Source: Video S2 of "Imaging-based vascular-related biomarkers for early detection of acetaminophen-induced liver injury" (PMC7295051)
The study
The authors examine how APAP overdose acts on endothelial cells and hepatocytes, using treated mice, cultured human endothelial cells and imaging of the liver circulation.

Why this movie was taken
It belongs to a set of 2D Matrigel tube-formation assays comparing untreated cells with cells given 20 or 40 mM APAP. Two human cell types were mixed in equal numbers (25,000 each) and seeded on Matrigel in a chamber slide: endothelial colony forming cells (ECFC) expressing GFP (green), and SK-HEP-1 cells, described as hepatic endothelial, stained with CellTracker Red CMTPX (red). Overlap looks yellow. By the supplementary caption the SK-HEP-1 cells here were treated with 20 mM APAP. This is not certain: the main text numbers the videos differently and implies Video S2 is an untreated control, possibly with HUVEC as the red cells. Single panel, live widefield fluorescence imaging at 37 °C, one frame every 30 min up to 12 h (25 frames). No clock or scale bar is visible.

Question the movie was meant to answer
How do the green and red cells arrange themselves on Matrigel over time under this condition, and do they form pseudovessels?

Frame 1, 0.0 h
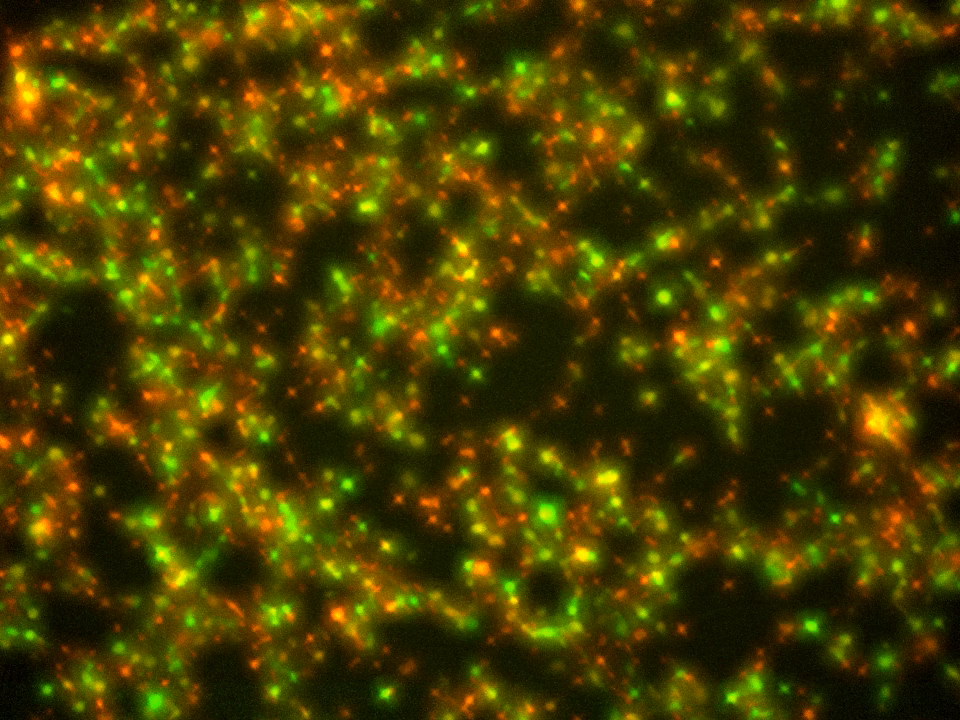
Two human endothelial populations share a bed of Matrigel, a laminin- and collagen IV-rich basement membrane gel: GFP-expressing ECFC, which are highly proliferative progenitors, and CellTracker-loaded cells, SK-HEP-1 by the caption but possibly HUVEC. On such gels, endothelial cells normally bind laminin through integrins, spread and pull on the soft matrix with actomyosin, deforming and gathering it beneath them as the network assembles (PMC6327038). In other cells on Matrigel, blocking myosin II slows this patterning (PMC6834294). Within hours they join into cords around cell-free meshes, a process that needs energy, motility and stable cell-cell junctions. APAP could weaken any of these, directly or through reactive metabolites and oxidative stress. The movie tests whether the mixed cells still build pseudovessels. The caption says the CellTracker population received 20 mM APAP, but the main text implies an untreated control, so the treatment is open.

The cells have already attached and begun to sort into a rough network. Many CellTracker cells are small and star-shaped, with short protrusions probing the gel, while GFP cells are rounded or elongated, some lined up end to end. Both types intermingle in broad, loose bands around empty gaps, and a few compact mixed clumps have formed. No continuous, smooth cords exist yet. Double signal probably reflects cells stacked in widefield depth, so it is not evidence of fusion.

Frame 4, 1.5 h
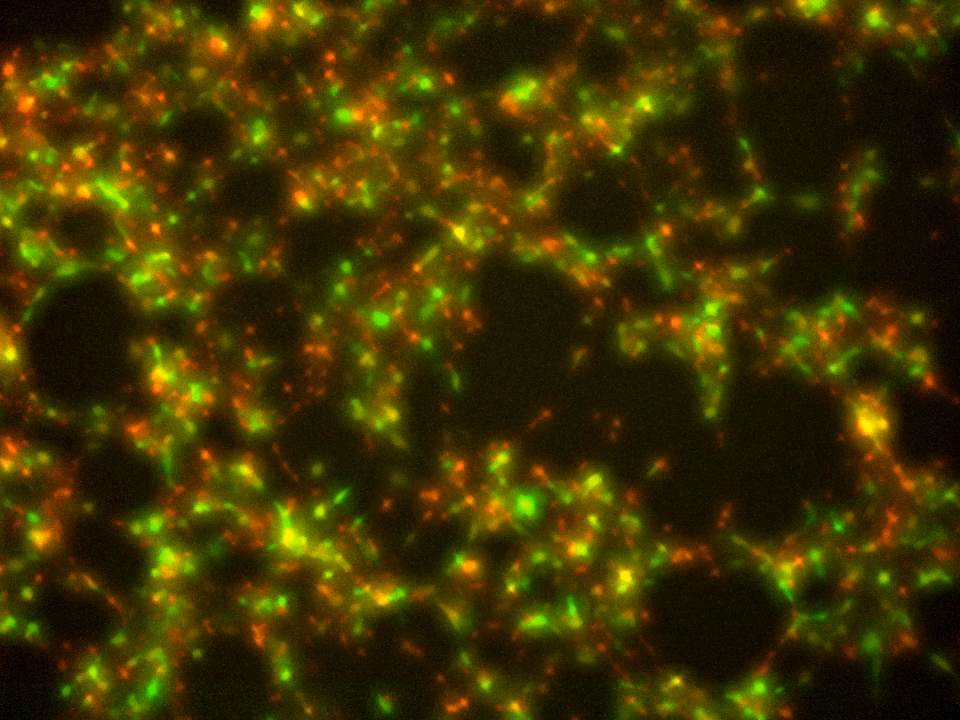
Both cell types are now contracting the loose bands into a coarser network, so they still have working adhesion and actomyosin at this stage. Cells withdraw from the gaps and gather at their edges, leaving larger, rounder meshes with sharper borders. A rounded GFP cell beside the central gap elongates and joins the neighbouring band. GFP-expressing ECFC generally stretch from beads into spindles, several lying along mesh borders as if aligned with tension in the gel. CellTracker cells stay mostly small and star-shaped within the bands, though a few stranded in the central gap become spindle-like, and thin CellTracker-rich strands now run between clusters beside the lower mesh.

Ninety minutes is too short for division to explain this, so migration and matrix pulling probably drive it. The widening gaps look like cell relocation, though loss of some cells cannot be excluded. If 20 mM APAP is present, it has not blocked early rearrangement; whether it slows it needs the control. Cords remain lumpy and incomplete.

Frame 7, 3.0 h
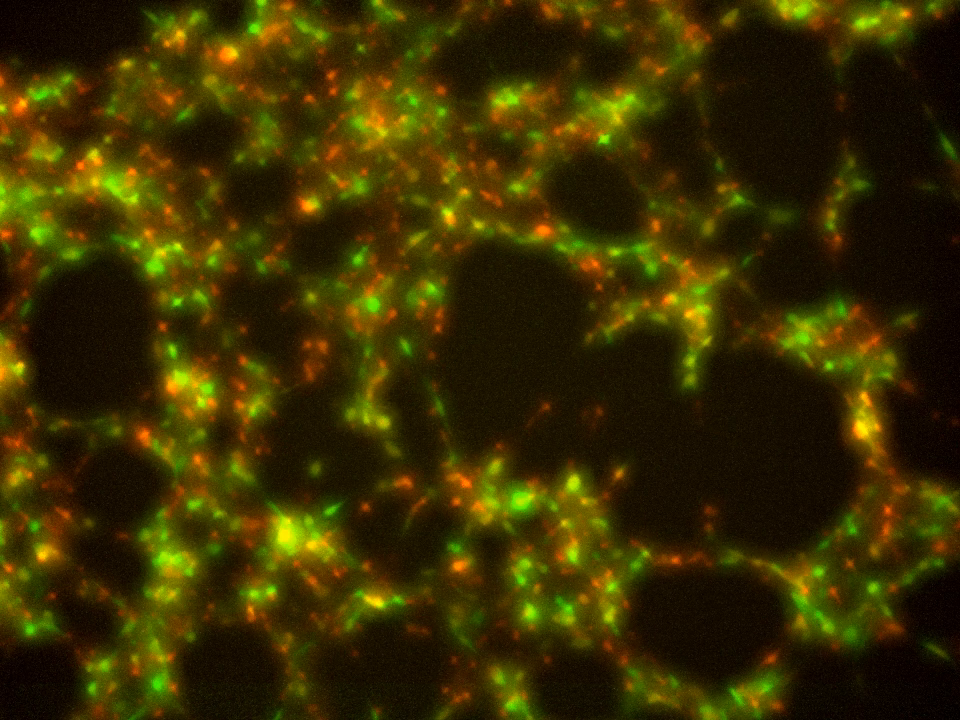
Both cell types are coarsening the network and turning loose bands into tension-bearing cords, as expected if cells pull on each other and on the gel. Cells around the large central gap draw into a smoother border, and a nearly continuous mixed cord forms along its upper edge. Small holes inside bands close while large meshes open. The bright compact clump at the far side of the central gap stretches into a column linking its neighbours, so clumping here is not a dead end.

The two populations also build bridges together. Below the central gap, a CellTracker-rich strand and a GFP-containing spindle draw end to end, nearly closing the divide from the lower mesh. Elsewhere, a GFP cell elongates thinly from a band toward the lower cluster. A blunt tongue without a partner shortens instead, probably pulled back by its parent band.

Most isolated CellTracker cells barely move, perhaps lacking neighbours to pull on. These cords are multicellular alignments; the movie cannot show lumens.

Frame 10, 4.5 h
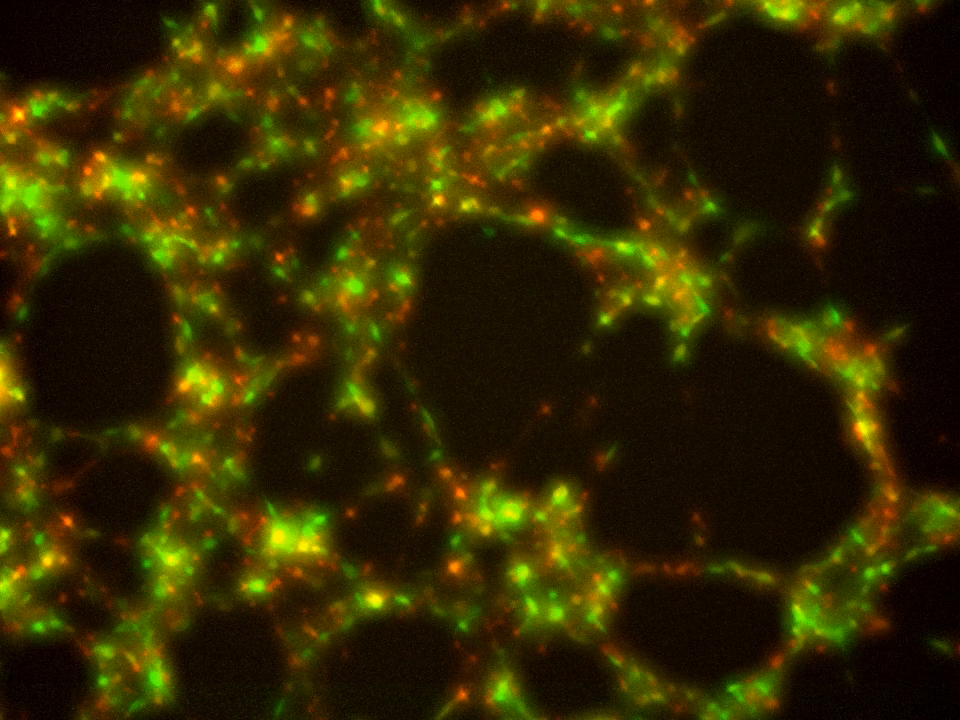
Both cell types keep contracting the network, and it now sorts supported links from unsupported ones, as expected if tension strengthens strands anchored at both ends and pulls in those with a free end. The bridge below the central gap closes into a taut mixed strand, and the column on the gap's far side narrows into a smoother cord. Several GFP spindles now line up in a thin file between the left band and the lower cluster, extending a link that began as one cell.

Free-ended projections fail. One prong of the tongue retracts and leaves a single cell behind, and the lower cluster draws away from a small mixed outgrowth, probably because cell-cell adhesion gave way there before adhesion to the gel. The bright lower-left clump tightens into a block instead of stretching.

The pace eases only gradually: cells move almost as far in the last 30 minutes as in each half hour before, and the labelled area keeps shrinking, from about 43% to 36% of the field since 3 h. Pulling forces are therefore not yet balanced. Toxic slowing is possible but cannot be separated without the control.

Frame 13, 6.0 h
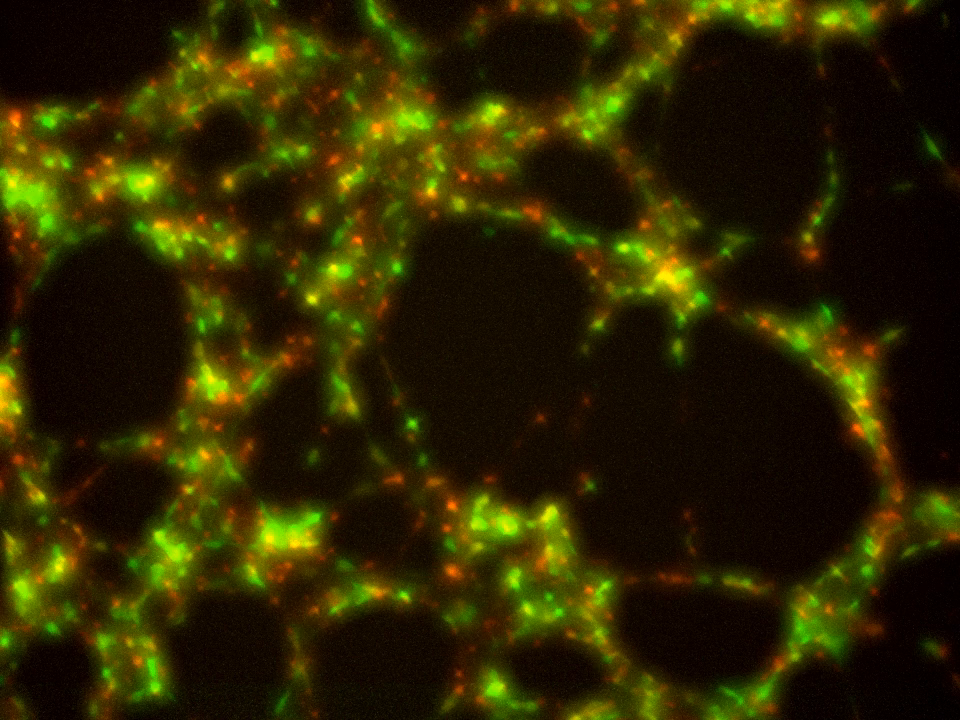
Both cell types are still shortening and narrowing supported links, steadily but a little more slowly than before, so the network is relaxing toward a balance of forces it has not reached. The left border of the central gap draws outward, and the node at the end of the upper cord compacts while the far-side column straightens into a smoother arc whose tapered tip reaches toward it. Farther out, a small forked mixed cluster becomes one slender file, and a diffuse band between two lower meshes thins into a strand. Probably actomyosin pulling along shared axes aligns these cells.

Single-cell links look more fragile. Beneath the upper node, the GFP cell at the end of a retracting prong parts from it by about 5.5 h. In the file joining the left band to the lower cluster, a GFP cell stays spindle-shaped until 5.5 h, then rounds up by 6.0 h. It may be entering mitosis, losing grip under tension or becoming injured; one frame cannot decide, and it does not show APAP toxicity. The mixed bridge below the central gap persists, while the lower-left clump remains a block. Most cells retain their label, with no widespread rounding.

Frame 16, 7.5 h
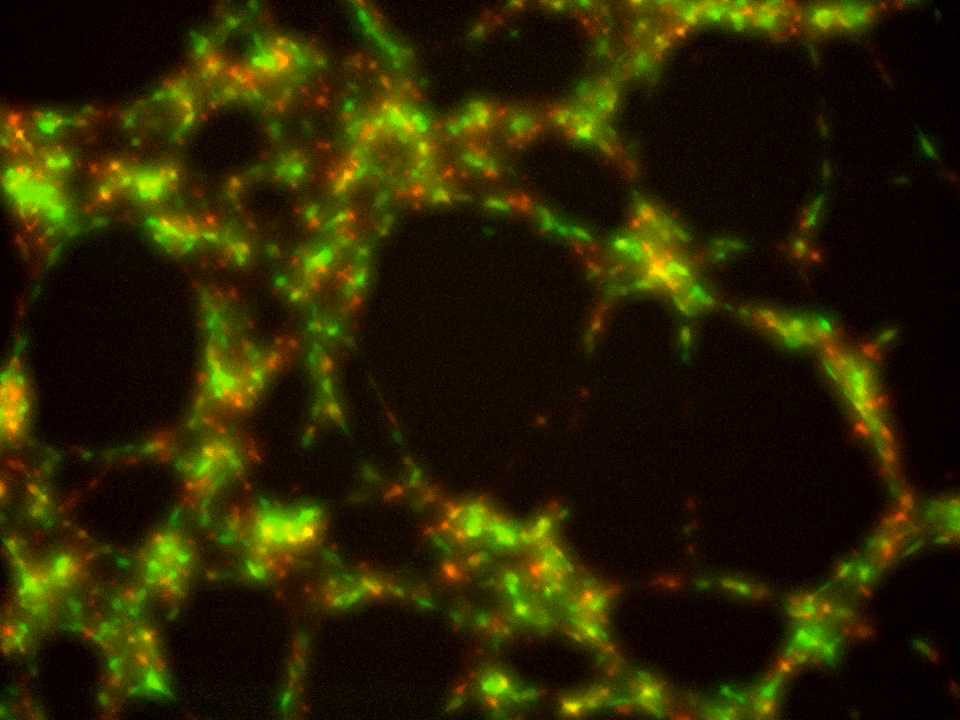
Both cell types are still consolidating the network, and detached cells can be recovered. The tongue on the central gap's left border narrows as its parent band pulls outward, and a long-isolated GFP cell below it moves up with a CellTracker cell to form a second, mixed prong. The small outgrowth beside the lower cluster is drawn in over about an hour and meets its edge, so its separation at 4.5 h was not lasting, while that cluster merges its two lobes into one denser mass. Beneath the upper node, a short prong lines up with the dim GFP cell stranded at its tip and becomes a slender mixed file pointing into the central gap, so a free end can be rebuilt as well as lost. Thin unseen processes or tension carried through the gel could have guided these cells.

The rounded GFP cell stays bright and compact through 7.0 h while moving toward the lower cluster. By 7.5 h, only dimmer, elongated GFP cells lie there. It may have respread or divided, but its fate is unresolved. The file's upper end now falls short of the retreating band, so this link has probably failed. By contrast, the upper node and far-side column now nearly touch as the column narrows. Active remodelling at 7.5 h argues against general motile collapse, not against milder APAP effects.

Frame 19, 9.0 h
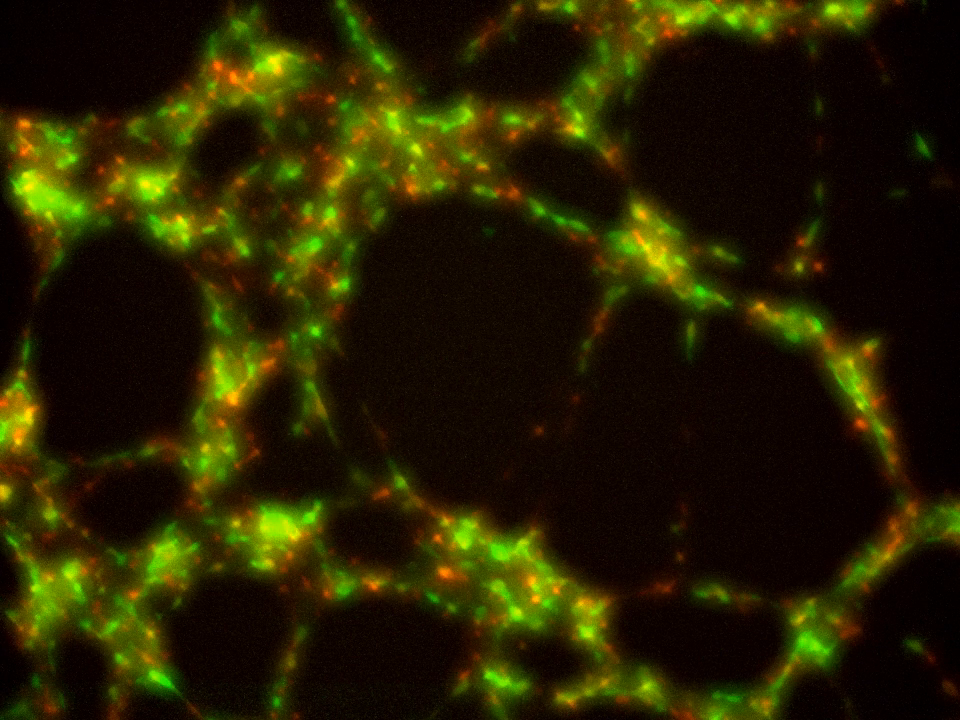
Both cell types keep tightening the network, now mostly by thinning anchored strands and compacting nodes. In the left network, the upper outer band draws inward from its margin, while the mixed strands on either side of the neighbouring mesh narrow toward their nodes. The small hole beside the central gap's upper left shoulder partly fills as cells crowd in, and the nearby hub becomes denser. Sustained actomyosin pulling probably explains this.

The exception is the mixed file beneath the upper node, which stretches farther into the central gap toward stranded CellTracker cells, although its end is free. Aligned gel between them could be guiding it, but the gel is not imaged.

Other gaps are harder to close. A GFP spindle at the upper node tapers toward the far-side column, but the column's tip blunts and draws back slightly, so they remain close without a clear join. The forked tongue lengthens, yet the facing file's thin process shortens, supporting failure of that link. The mixed bridge below the central gap looks sparser at its centre, and the GFP cell beneath the upper node, parted from it since about 5.5 h, stays detached.

Changes are gradual, without widespread rounding. The slower pace could reflect maturation, depleted free cells or mild toxicity; only the control can distinguish these.

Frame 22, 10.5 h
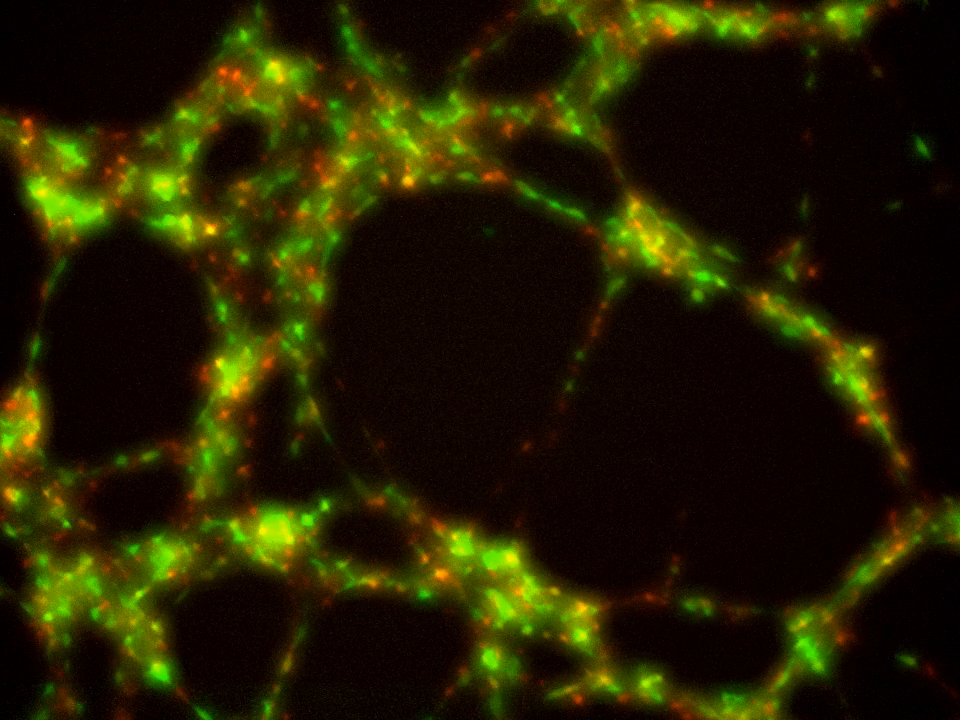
Both cell types are still shortening the network, and cells that looked lost are again being reclaimed. The GFP cell beneath the upper node shortens and reaches the node's edge over about an hour, so its separation since about 5.5 h was temporary. That node also gains a thin link to the band above and now nearly or fully meets the far-side column. The column's opposite end thins and blunts, leaving a dim gap before the lower strand. Probably finite cell material under tension closes one join while straining another.

On the central gap's left border, cells line up into a smoother edge as it draws outward. The forked tongue sends out a fine process, and by 10.0 h a faint thread reaches the dim GFP spindle it had lost hours before, beside the base of the lower file. The file's own process stays unattached, so that older link remains failed while a neighbouring one forms.

The mixed file beneath the upper node keeps lengthening, and a stranded CellTracker cell drifts into its line until it almost meets the tip. The bridge below the gap stays sparse, its GFP segment shortening. Continued retrieval and probing argue against general motile failure, though subtler APAP effects remain possible.

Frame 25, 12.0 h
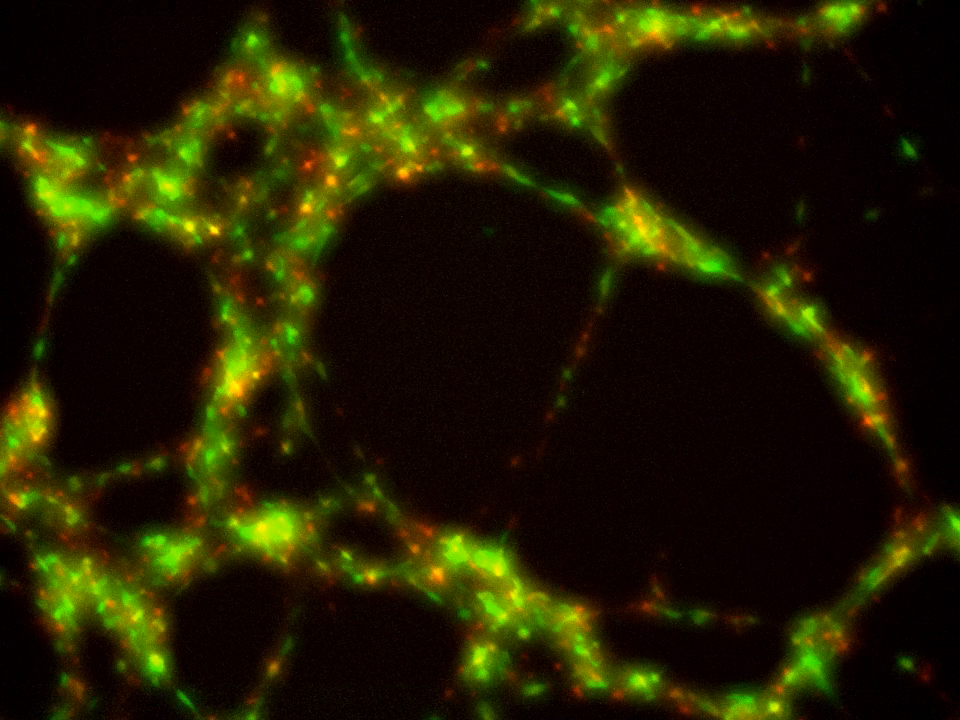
Both cell types end the movie still under tension and still motile, tightening some joins while losing others. At the upper node, loose GFP cells align into a smooth spindle that tapers onto the far-side column, strengthening that join. The column also reclaims the small mixed cluster beside it. The mixed file beneath the node takes in a stranded CellTracker cell by about 11 h and lines up with others deeper in the gap, and at 12 h the lower cluster extends a GFP process toward them. A new bridge across the central gap is being assembled, but it still has breaks.

Two lower links weaken: a short branch of the lower cluster retracts and strands a GFP cell, and the band between the bright lower-left masses draws apart, probably as each mass contracts. In the bridge below the central gap, GFP cells lengthen again and join the CellTracker cells at its centre, while its far end loses its faint contact with the node there.

The thread from the forked tongue to the GFP spindle beside the lower file persists for 90 minutes but gains no visible cells, so it looks like a fine process rather than a cord.

By 12 h both populations share pseudovessel-like mixed cords, though lumens remain unproven. If 20 mM APAP is present, it did not prevent assembly; milder effects need the control.

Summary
GFP-labelled ECFC and CellTracker-labelled cells, SK-HEP-1 by the caption but possibly HUVEC, build one shared network, probably by gripping the Matrigel, pulling with actomyosin and keeping contact with neighbours. At 0 h both types lie intermingled in loose bands. By 3 h they have left the gaps and gathered into borders around large meshes, too fast for division to explain. From 3 to 6 h, bands anchored at both ends shorten and narrow into cords, while blunt unpartnered projections go on retracting and shed single cells. From 6 to 9 h, clusters compact into nodes, some detached cells are recovered, and a file of cells begins to grow from the upper node into the central gap. From 9 to 12 h, the upper node joins the far-side column, whose opposite end thins almost to a break, the file takes in a stranded cell, and the sparse bridge below the gap loses its far contact. Movement slows smoothly, without a pause, and has not stopped at 12 h. Labelled cells cover about 56% of the field at first and 24% at the end. There is no widespread rounding. CellTracker signal fades gradually, by about two-fifths in one isolated cell followed from 3 to 12 h, and isolated cells fade similarly in Video S1, so bleaching or dye loss is likelier than toxicity.

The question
Both populations assemble into mixed, pseudovessel-like cords and nodes around open meshes, without sorting into separate GFP and CellTracker territories. The 0 and 3 h frames show loose bands becoming mesh borders, the 6 h frame shows cords, and the 9 and 12 h frames show their compaction and uneven connections. The movie answers clearly how the cells arrange themselves, and partly whether they form pseudovessels, because widefield images cannot show lumens. The companion movies sharpen the treatment question. At 12 h, the largest connected piece holds about 98% of the labelled area here and 91% in Video S1, captioned as untreated, and cells move at similar speeds in both. It holds only 7 to 30% in Videos S3 to S6, which end as islands or scattered cells. By the captions, untreated HUVEC (S4) would assemble worse than 20 mM HUVEC (S5), which is odd; two controls (S1, S2) followed by 20 and 40 mM pairs (S3 and S4, S5 and S6) fits better. This movie is therefore more likely an untreated control, though that is inference from one field per condition with unequal starting density. If it is the 20 mM condition, APAP did not prevent assembly within 12 h.

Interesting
1. Below the upper node, a short mixed projection at 6 h roughly doubles its length by 12 h as a single file, and a stranded CellTracker cell drifts into its line and joins it by about 11 h. Free ends therefore need not retract. Tension-aligned gel fibres might guide both file and cell, and aligned fibres do span neighbouring cells on fibrous gels (PMC6327038). The lengthening is clear, the cause a guess; imaging fibres or cutting the file by laser would test it.

2. GFP cells often form spindles across narrow spans, while CellTracker cells look smaller and more punctate. ECFC may bear more of the bridging load, but dye distribution and focus could mislead, so confidence is low to moderate. Swapping labels, confocal membrane imaging and single-type cultures would test it.

3. The column gains its upper node and neighbouring cluster as its lower link thins, and the file above that cluster breaks into scattered cells. Limited cells under tension may trade joins. The timing is suggestive; traction microscopy, laser cuts, and varied cell density or myosin inhibition would test it.

